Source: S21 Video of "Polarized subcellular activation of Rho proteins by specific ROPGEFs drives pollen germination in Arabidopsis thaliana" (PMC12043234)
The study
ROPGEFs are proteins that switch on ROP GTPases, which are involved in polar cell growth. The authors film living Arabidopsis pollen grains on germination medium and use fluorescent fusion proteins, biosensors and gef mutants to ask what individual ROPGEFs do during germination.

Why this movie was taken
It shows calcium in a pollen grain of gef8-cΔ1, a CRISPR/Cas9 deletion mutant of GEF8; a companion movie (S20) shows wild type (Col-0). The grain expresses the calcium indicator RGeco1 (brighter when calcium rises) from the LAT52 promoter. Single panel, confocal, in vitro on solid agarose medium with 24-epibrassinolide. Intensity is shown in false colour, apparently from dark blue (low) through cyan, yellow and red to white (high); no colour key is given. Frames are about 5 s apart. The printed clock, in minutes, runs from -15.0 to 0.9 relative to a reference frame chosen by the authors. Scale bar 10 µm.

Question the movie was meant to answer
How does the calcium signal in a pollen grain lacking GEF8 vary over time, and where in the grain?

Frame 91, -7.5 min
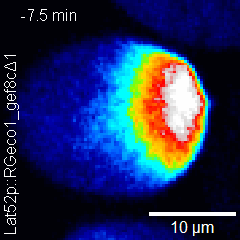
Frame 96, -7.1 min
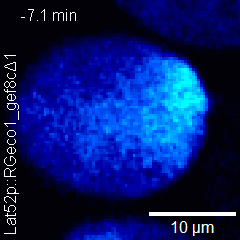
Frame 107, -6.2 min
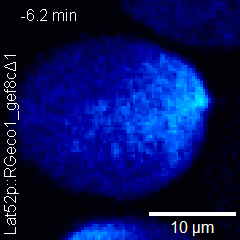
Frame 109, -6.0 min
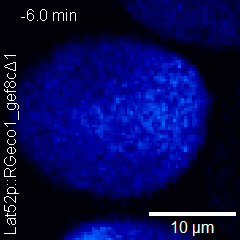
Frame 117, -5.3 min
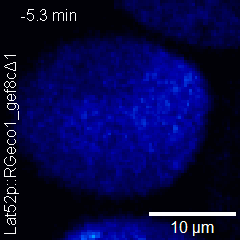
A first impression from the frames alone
The grain may breach or weaken its surface at a point, answer with a wound-like calcium surge, then reseal and germinate beside it. The point begins to show before the surge (-8.3 to -7.8 min). The surge arrives within one 5 s interval at -7.5. The residual calcium at -7.3 and the pulses at -6.8 and -6.4 focus just behind the point, then supply collapses by -6.0. A faint spur appears outside the point and persists to 0.9 while the nub forms elsewhere. One sequence would link these: local wall or membrane failure, calcium entry from the medium, leakage of some cytoplasm, and resealing. Calcium entry through membrane wounds and calcium-dependent resealing are known in other cells; applying them here is a guess. A failed first outgrowth without rupture, a wall fold or adhering material also fit. Against a wound, the surge maximum is broad and lies inside the pole rather than being pinned to the point.

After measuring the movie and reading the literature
Pollen calcium surge without a visible wound
In one mutant pollen grain a small surface point forms, calcium surges for about 15 seconds and a thin dim spur grows slowly at the point before the tube emerges 2.5-3.5 micrometres away, but nothing visibly leaks, deflates or breaks open, so a wound is not supported and the cause is untested.

One mutant grain was available, and no test of membrane integrity can be made on it. Its events are real in the pixels. From about -8 min the pole sharpens to a point of one or two native pixels. Polar calcium then nearly doubles within one frame, saturates, and falls back within about 15 s while a weaker rise spreads rearward. Pulses follow, the pole goes quiet, a dim spur lengthens at the point, and the tube emerges a few micrometres away.

The wound reading fits neither timing nor shape. Most spur growth comes minutes after the surge, so it is not a jet released by a breach. No cloud of reporter appears beside the point. The outline does not deflate, although the same measurement sees true emergence in the one wild-type grain as a sudden jump. The surge is broad and centred inside the pole. The later dimming is shared by a neighbouring grain and reverses. A submicron breach that seals in seconds would escape all of this.

A failed first outgrowth is the account I keep, at about 45%, and one added test weakened it. Calcium had been drifting along the pole toward the later nub for minutes before the surge, and in 6 of 10 frames just before it the peak lay near the nub, against 3 of 10 near the point. In favour, 12 of 17 surge and later frames peak behind the point, and after the quiet period 52 of 53 peak at the nub and none at the point. So the polar calcium zone moves, with an interruption, rather than switching cleanly between two sites. The authors' own arrowheads mark the upper pole from the start.

Most of this is known in kind. The paper shows and plots this surge in Fig 4G, 4H and S7C, and other traces have tall peaks. It reports lateral shifts of GEF domains. VPS13a work describes brief spikes before germination in wild type and build-up under the wall. OSCA work describes spike-and-rest modules controlled by water status. What remains new is a spur that persists at a bulged point beside the final exit, seen in 1 of 1 mutant and 0 of 1 wild-type grains with this reporter; nothing follows about GEF8.

The deciding experiment is transmitted light with propidium iodide and a wall or callose stain at sub-second intervals, counting points, spurs and surges in many grains of both genotypes.

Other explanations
1) Ordinary calcium spike on a continuously drifting pole, with the point coincidental: about 30%. For: drift of 0.34 µm/min before the surge; tall narrow peaks appear in other S7 Fig traces, Col-0 included, by eye. Against: the pulses after the surge return toward the point.
2) Spur is coat or wall material, or a strand to the dim grain at right, unrelated to calcium: about 16% as the whole account. For: it approaches that grain and its fast fluctuations do not follow local calcium (detrended r -0.06 to 0.17, noisy). Against: it forms exactly at the point. Contact with that grain could not be settled.
3) Membrane or wall breach, wound calcium, leak and reseal: about 6%. For: the point precedes the surge; onset within one 5 s frame; calcium in the medium. Against: the maximum is not pinned to the point; the outline changes by about 1 µm or less through frames 86-95 without deflation; background beside the point stays at 0-0.4 just above it and at most 1.5 in one frame below; the spur grows minutes later; the rear dip is shared by a neighbour and reverses. Positive control, 1 of 1: true emergence in S20 gives an outline step of 6-12 px in one frame and 20-25 px by the next. A submicron breach sealing within seconds would escape this test.
4) Focus, drift or display artefact: about 3% for point and surge. Focus may contribute to the shared dip and to spur brightness.

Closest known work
Nearest, PMC11712023 (VPS13a, opened by search): wild-type pollen has a first calcium spike of <30 s, then a gradual rise to germination; in vitro R-GECO1 imaging shows build-up between outer wall and cytoplasm during calcium waves. Same: brief spike without immediate outgrowth, material at the pole. Differs: spike shortly after hydration, no external spur, no move of site in the passages read.
PMC12043234 (source, opened): same grain, surge plotted; GEF domain shifts laterally. Differs: no spur, no calcium position along the pole.
PMC11136663 (OSCA2.1/2.2, opened): hypo-osmotic control of pollen calcium spiking; spike-and-rest modules repeat until germination. A non-wound cause; no spur.
PMC4404733 (opened): one or two strong ARO1-GFP vesicle peaks in the region where the tube breaks through the exine. No calcium imaging in the passages read.
PMC5225640 (SEC3A, opened): cites multiple germination sites after partial complementation. No calcium surge or abandoned point.
Left as new: only the persistent spur at a bulged point beside the final exit, in one grain. Searches 25 and 34 gave no direct match.

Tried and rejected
Clean switch between two calcium sites: narrowed after a check showed drift toward the nub before the surge. Grain area at fixed threshold: rejected, follows brightness; replaced by a locally normalised outline checked on wild-type emergence. Spur-calcium coupling: raw r 0.58 is a slow trend and is lost on detrending; noisy, so a weak negative. Rear dimming as lost cytoplasm: rejected, shared by a neighbour and reversed. Gap to the right-hand grain: too dim to settle contact. Last two frames identical, none repeated around the surge. Not possible here: dye entry, wall or membrane stain, transmitted light, more grains.

